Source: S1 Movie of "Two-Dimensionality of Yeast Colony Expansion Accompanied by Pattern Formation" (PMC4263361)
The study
The authors grow budding yeast (Saccharomyces cerevisiae, Σ1278b background) on agar plates with different agar and sugar concentrations, measure the size, outline and surface of the colonies, and compare cells that carry a functional copy of FLO11, a gene for a surface adhesin, with cells that lack it (flo11Δ). They also use mathematical and physical models.

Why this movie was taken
It records the earliest stage of growth of FLO11 cells on a solid surface; a companion movie shows flo11Δ cells under the same conditions. Cells from a dilute liquid culture (OD600 = 0.001) were placed on a plate with 0.5% galactose and 1.0% agar, and filming began immediately afterwards. The liquid medium had the same composition without agar. Single greyscale view; no fluorescent marker is mentioned for this movie. The imaging mode, frame interval, total duration and scale are not given in the available text, and no clock or scale bar is visible in the first and last frames.

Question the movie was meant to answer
How do FLO11 cells grow and spread on agar in the first period after plating, and at what rate, for comparison with flo11Δ cells?

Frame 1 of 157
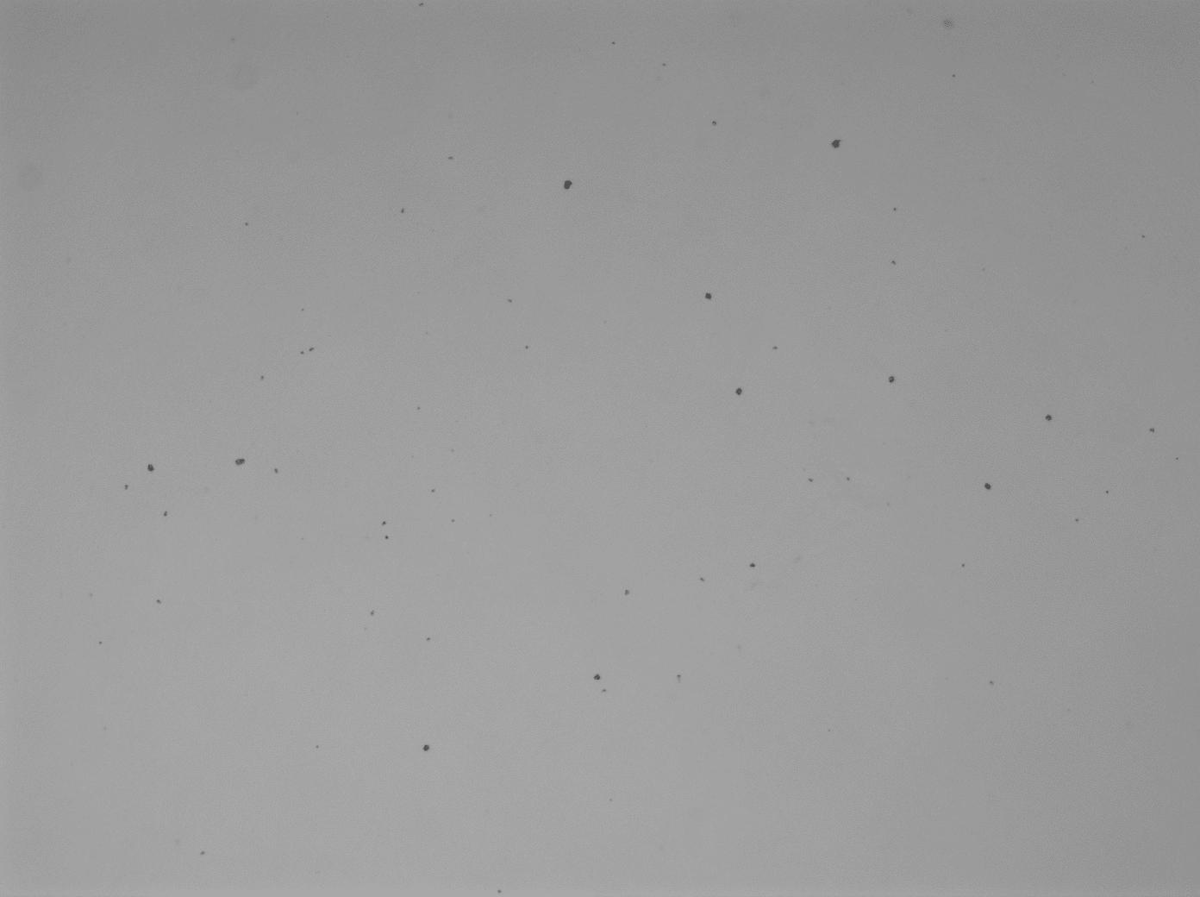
Founder yeast cells have just landed on the agar and have not yet built any colonies. Budding yeast cannot swim or crawl, so each founder can spread only by dividing: a mother makes a bud, the bud becomes a new cell, and the growing group pushes its members outward over the gel. Galactose, taken up and fed into glycolysis through the GAL pathway, is the main sugar; these cells were already grown on it, so they should need little time to switch metabolism. Flo11, a mucin-like protein anchored in the cell wall, is known from other work to make Σ1278b cells stick to each other and to surfaces, and it supports mats and invasive growth. The experiment asks how fast such cells multiply and cover the agar, to compare with cells lacking Flo11.

At this moment, roughly a dozen dark, compact bodies lie far apart, as expected from so dilute a culture, so each could start its own colony without early contact. A few look lobed or paired, probably budded cells or small clumps that came over from the liquid. The many fainter, smaller specks may be debris or agar particles rather than cells; growth will tell which are alive.

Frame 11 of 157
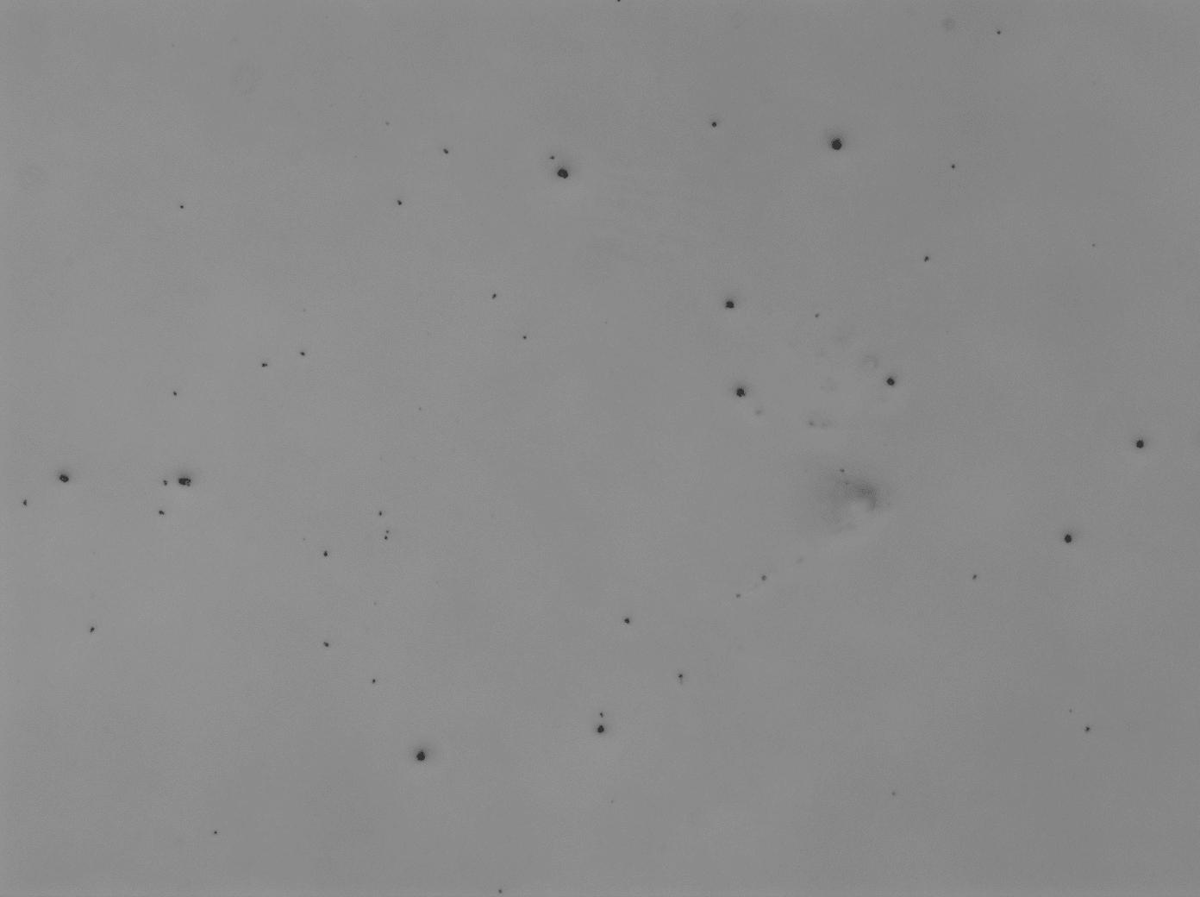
The founder cells have settled onto the agar, and no single one shows convincing growth yet. The earlier "just landed" was premature: many cells were still loose in the plating liquid. Those toward the sides were carried mostly outward, while several others barely moved, probably because they already touched the gel. Yeast cannot crawl, so flow in the draining or evaporating film is the likely carrier. Once the film thinned, all the cells stopped together and have held their places since, probably pressed onto the gel by surface tension. Flo11 may help hold them, but this movie alone cannot show that.

The cells look larger and haloed, but most of that change came abruptly as the motion ended, so it is probably a meniscus or focus effect, not budding. Over the last three frames the dark area of all the bodies together creeps up by about a tenth, which could be the first growth but is too brief to separate from settling. The same eleven or so large bodies remain. Many small specks drifted too, so they are not fixed agar particles and could be single cells. Growth rates are best measured from this settled state.

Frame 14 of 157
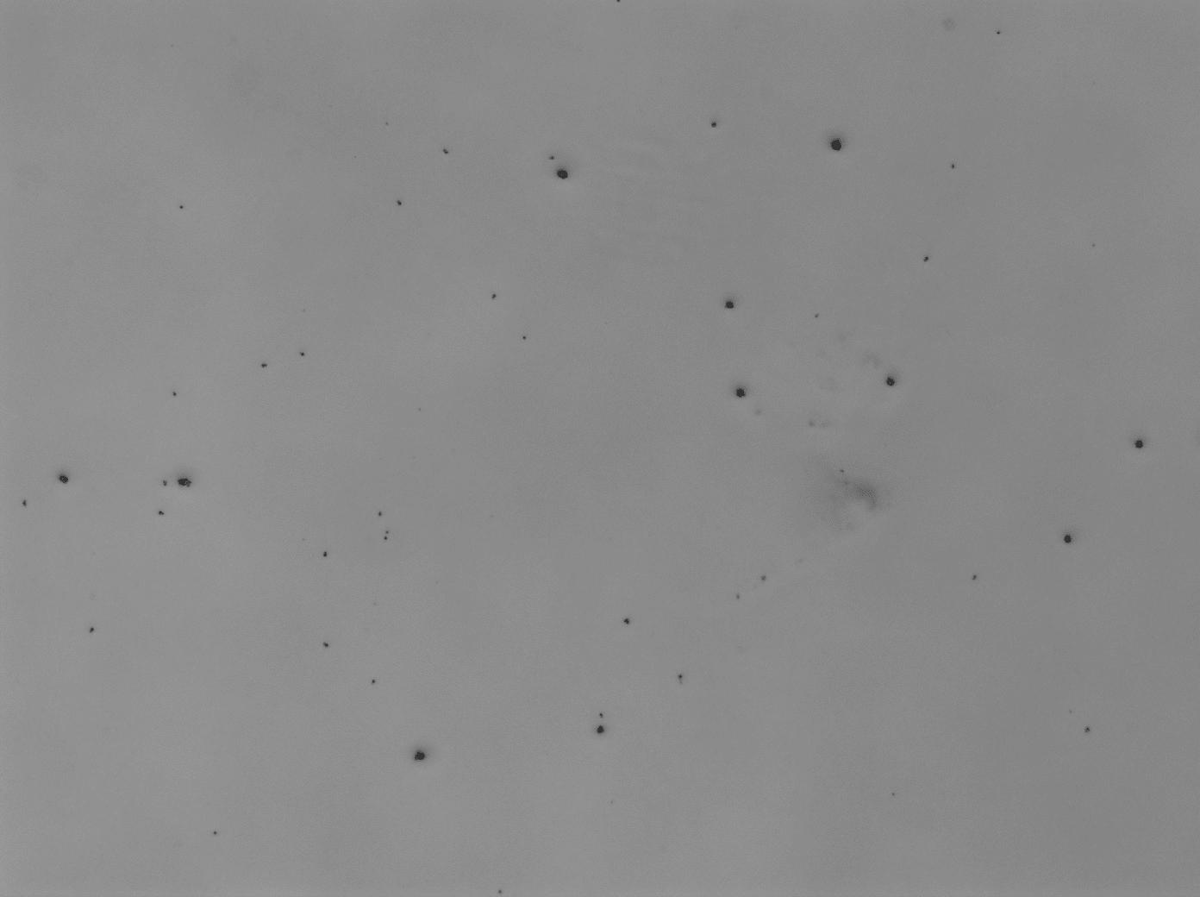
The founder cells remain settled and are probably starting to grow. The larger bodies together cover about a tenth more area over these three frames, although each change alone is within the blur between frames. Every large body and nearly every small speck keeps its place relative to its neighbours, with no new body beside any of them. This supports the earlier reading that the cells stopped drifting once the liquid film thinned.

The gain is slight, and a small focus change could contribute; the specks gain less, only a pixel or so each. Still, prompt growth would make sense: in other work, yeast already grown on galactose resumed growth on galactose gel after only a short lag [PMC5217116]. New cells are hard to see singly here, since one doubling widens a flat, compact group only about 1.4-fold. Without a known frame interval, no lag can be given a length, nor can these frames show whether Flo11 is acting yet. The specks remain unproven as living cells.

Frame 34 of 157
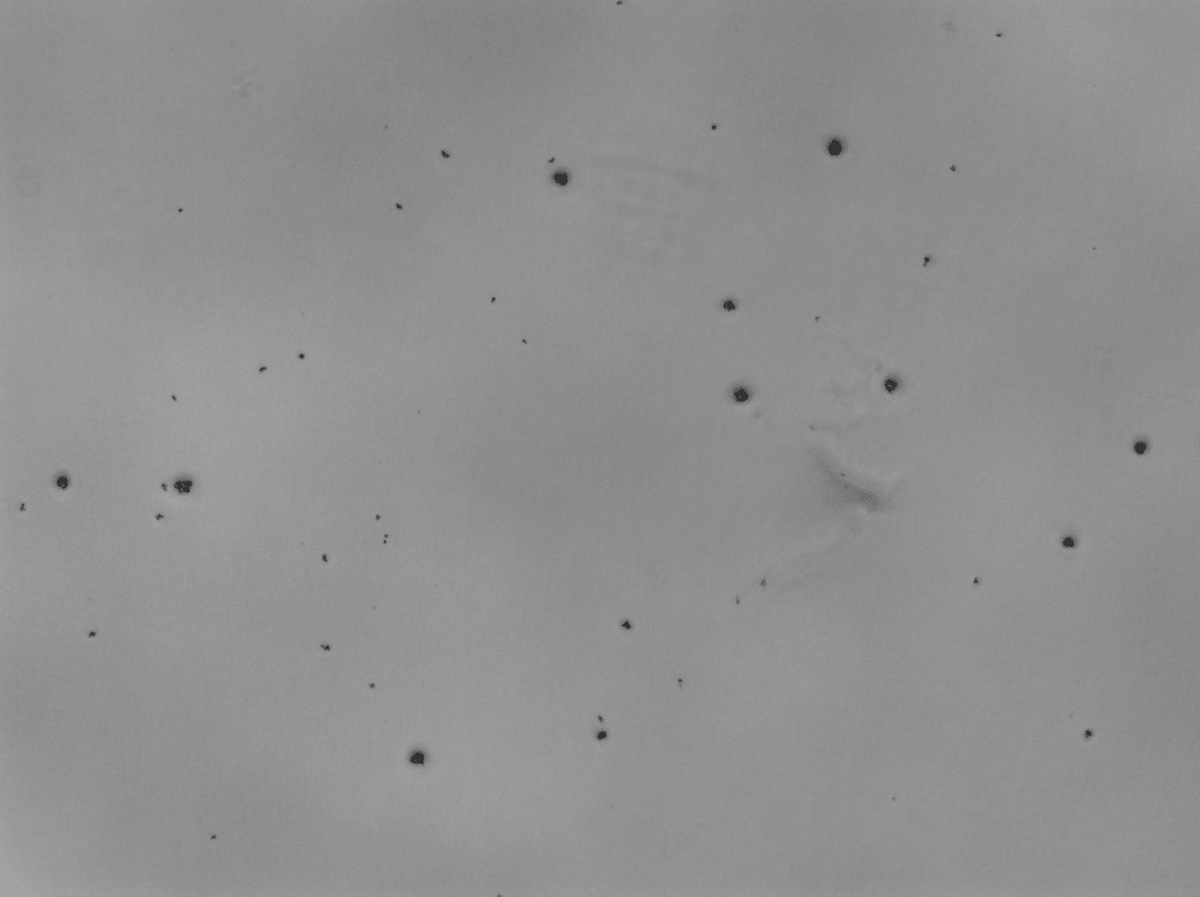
The yeast are clearly multiplying on the agar: most large bodies widen gradually to roughly 1.4 to 1.5 times their earlier width while keeping their places, about what one doubling would give in a flat group. This slow widening differs from the abrupt change at settling. Focus may add a little, but the faintest specks stay the same size while several others lengthen or gain a side lobe, which fits budding.

Many small specks are therefore living yeast, probably single cells or mother-bud pairs. That corrects my earlier picture of the large bodies as the founder cells: they are more likely clumps of several cells, probably carried over from the liquid. Flo11 adhesion or incomplete mother-daughter separation could hold them together, but only the flo11Δ comparison can tell.

The groups stay compact and grow in place, with no cells seen leaving. Newborn cells probably stay beside their mothers and push neighbours outward, fuelled by galactose still plentiful around such sparse groups.

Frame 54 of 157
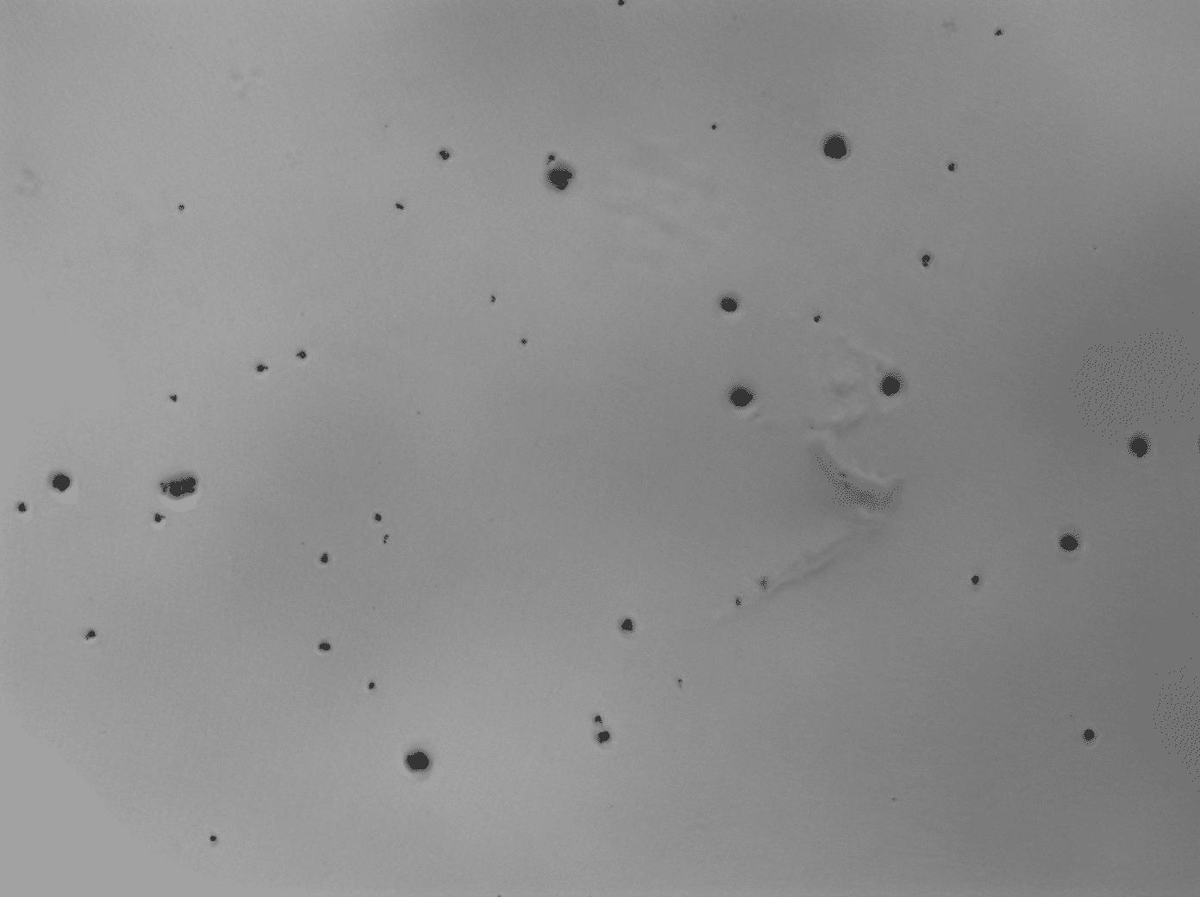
The yeast are growing steadily: most groups widen by another 1.3 to 1.4 times without a jump, again about one doubling of area over twenty frames. A similar rise over two successive intervals fits exponential division, with galactose probably not yet limiting. Width would underestimate cell number if cells are also piling up.

Newborn cells seem to fill the gaps in each group. Several ragged clumps are now rounder and more evenly dark, though the clump near the upper edge and the elongated one on the far side stay lobed. In the elongated clump, a small satellite has nearly joined the main body as both grow, so clumps can merge by expanding into each other. Rounding could come from cell adhesion, capillary forces in the thin water film or simple crowding, and Flo11's share cannot be separated here.

Many small specks have also enlarged, supporting their identity as living founders. A few have barely changed and may be dead cells, late starters or debris.

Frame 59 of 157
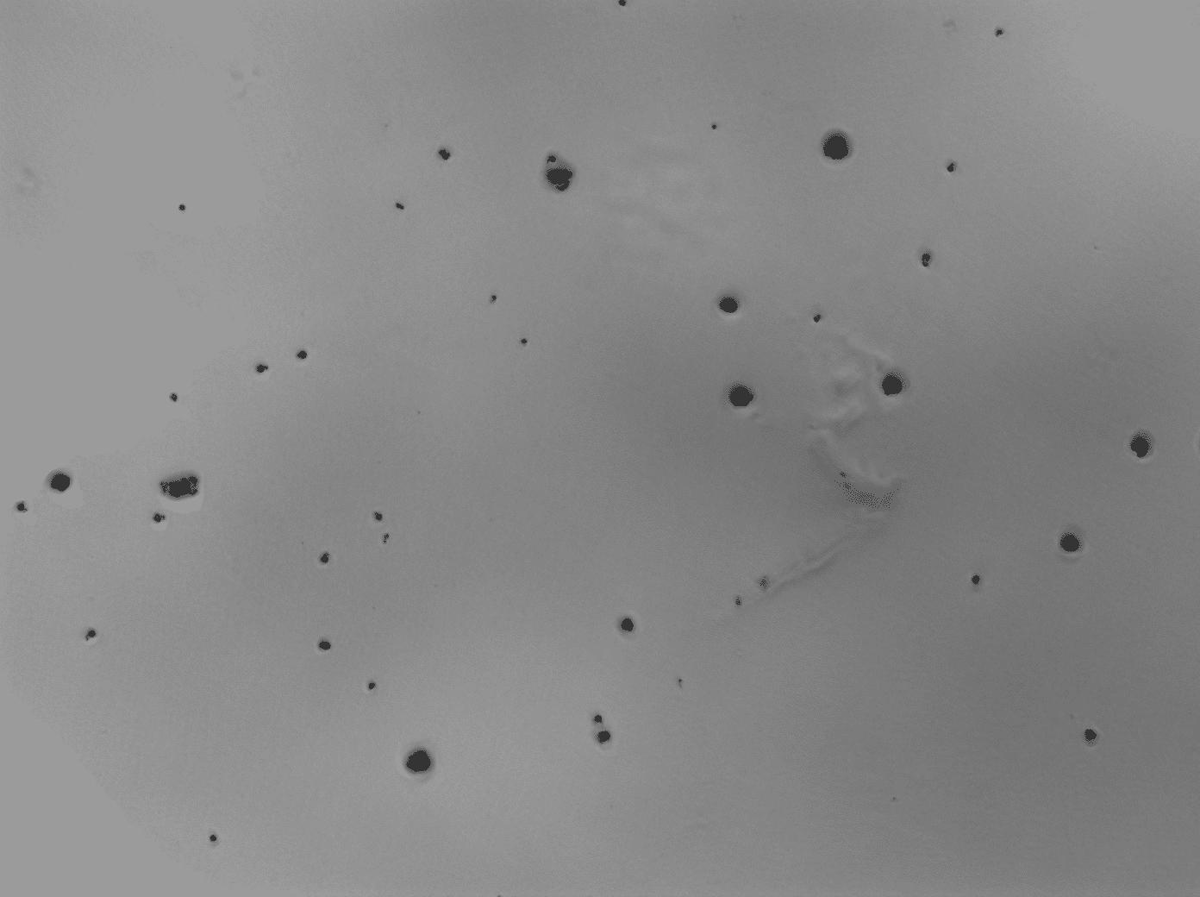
The yeast keep dividing in place, but this interval is short: at the earlier pace of about one area doubling per twenty frames, five frames should add less than a tenth to a group's width. The largest groups widen by about that much, close to the measurement limit, so they fit continued growth without giving a new rate.

The margins are more informative. The group near the far right edge and the one beside the scar in the gel each gain a small bulge that persists over the last few frames, probably new cells budded or pushed out at the rim. The rounding I noted earlier is therefore not a steady trend; local divisions can roughen an edge before neighbours fill in. The elongated clump becomes blockier as its satellite fuses with it, and the upper clump broadens toward its own satellite.

No cells visibly leave. The fine stippling that fades on the right is probably an image artefact, not cells.

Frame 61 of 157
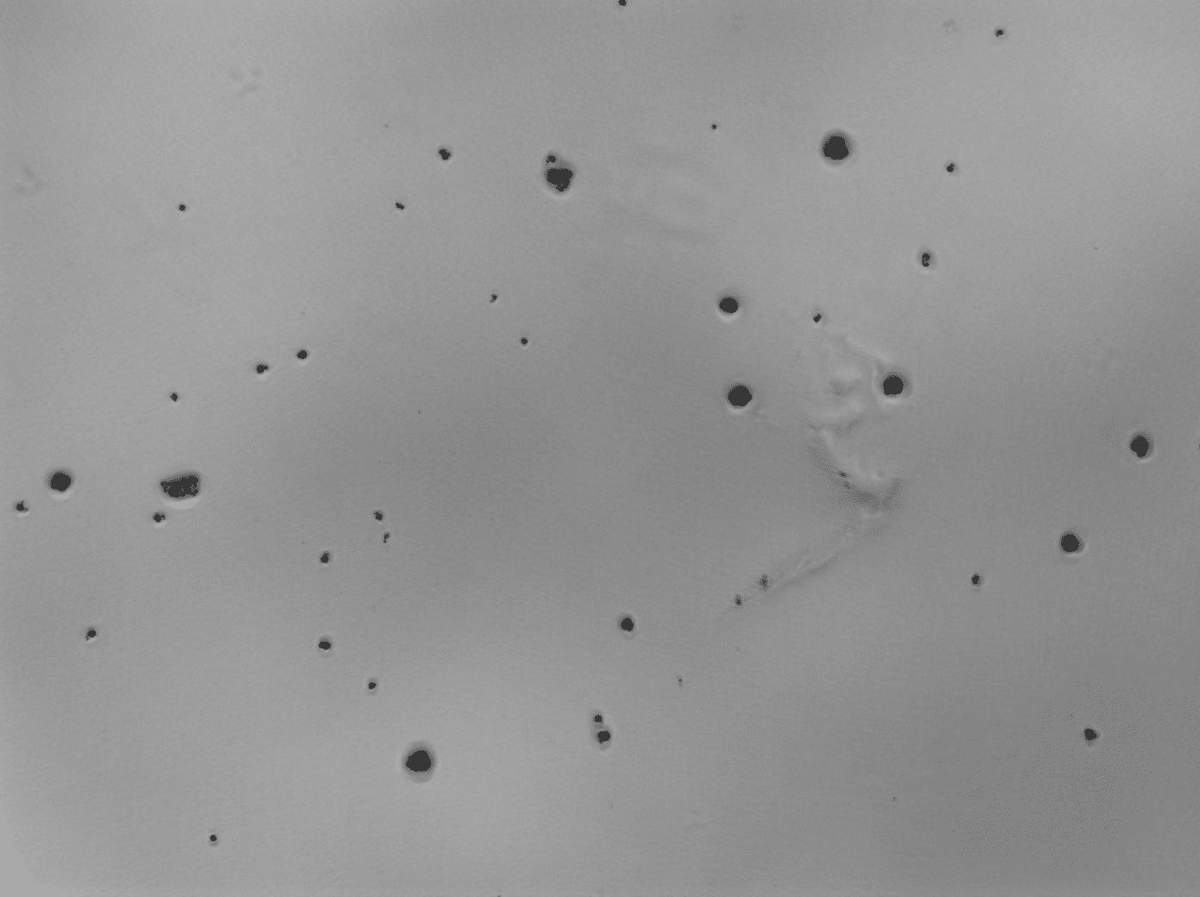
The yeast are probably still dividing, although two frames are too short to show it group by group. At the earlier pace, each group's width should grow by only 3 to 4 percent, less than one pixel for most groups. Taken together, the groups cover about 7 percent more area, which is what steady growth predicts and gives no sign of a pause or of galactose running out, though brightening of the background makes the figure uncertain.

Every group and speck keeps its place, and no new body appears on the open agar, so daughters still seem to stay with their mothers. The small bulge on the far-right group blends into a smoother, tapering outline. Neighbouring cells may be filling the notch beside it, as expected when divisions push cells into gaps, but the background brightens at the same time and could shift the apparent edge. The elongated clump and the upper clump remain lobed, so their cells have not yet packed into a round colony. Flo11's role remains untested here.

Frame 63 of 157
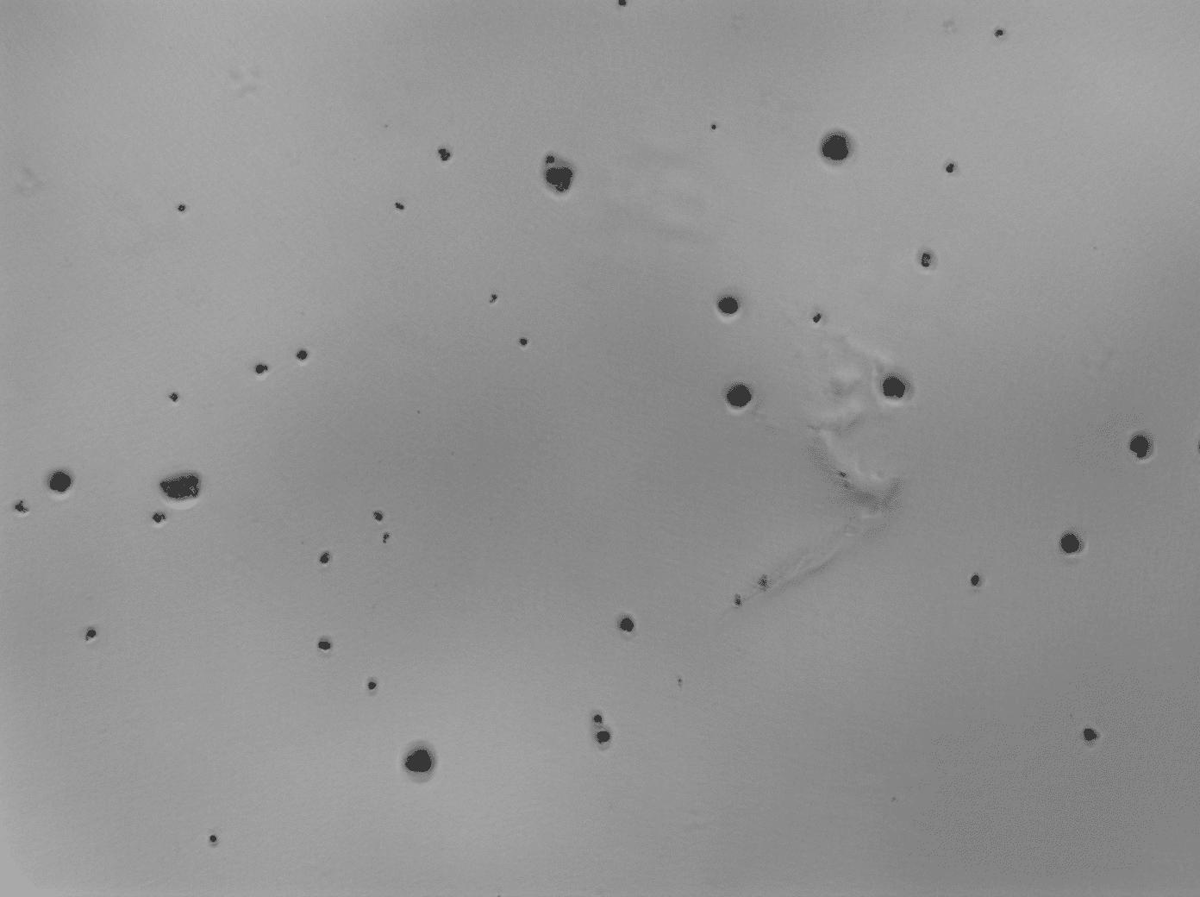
The yeast keep dividing in place: over two frames no single group widens enough to measure, but together they cover roughly 6 to 10 percent more area, close to the earlier pace. The outline of a few groups also changes. The group beside the gel scar broadens on its scar-facing lower side and gains a small notch there, as expected if one or two new cells were budded or pushed out at the rim. This shows only in the latest frame, so it needs to persist before it counts as growth.

The far-right group shows a notch again, which weakens my earlier suggestion that neighbouring cells had filled it; that smoothing was probably partly a contrast effect.

The elongated clump looks a little more evenly dark, with fewer pale gaps, which fits daughters packing the spaces between cells, though background brightness may contribute. Groups keep their positions and no cells visibly leave, so spreading still appears to come from division and local pushing.

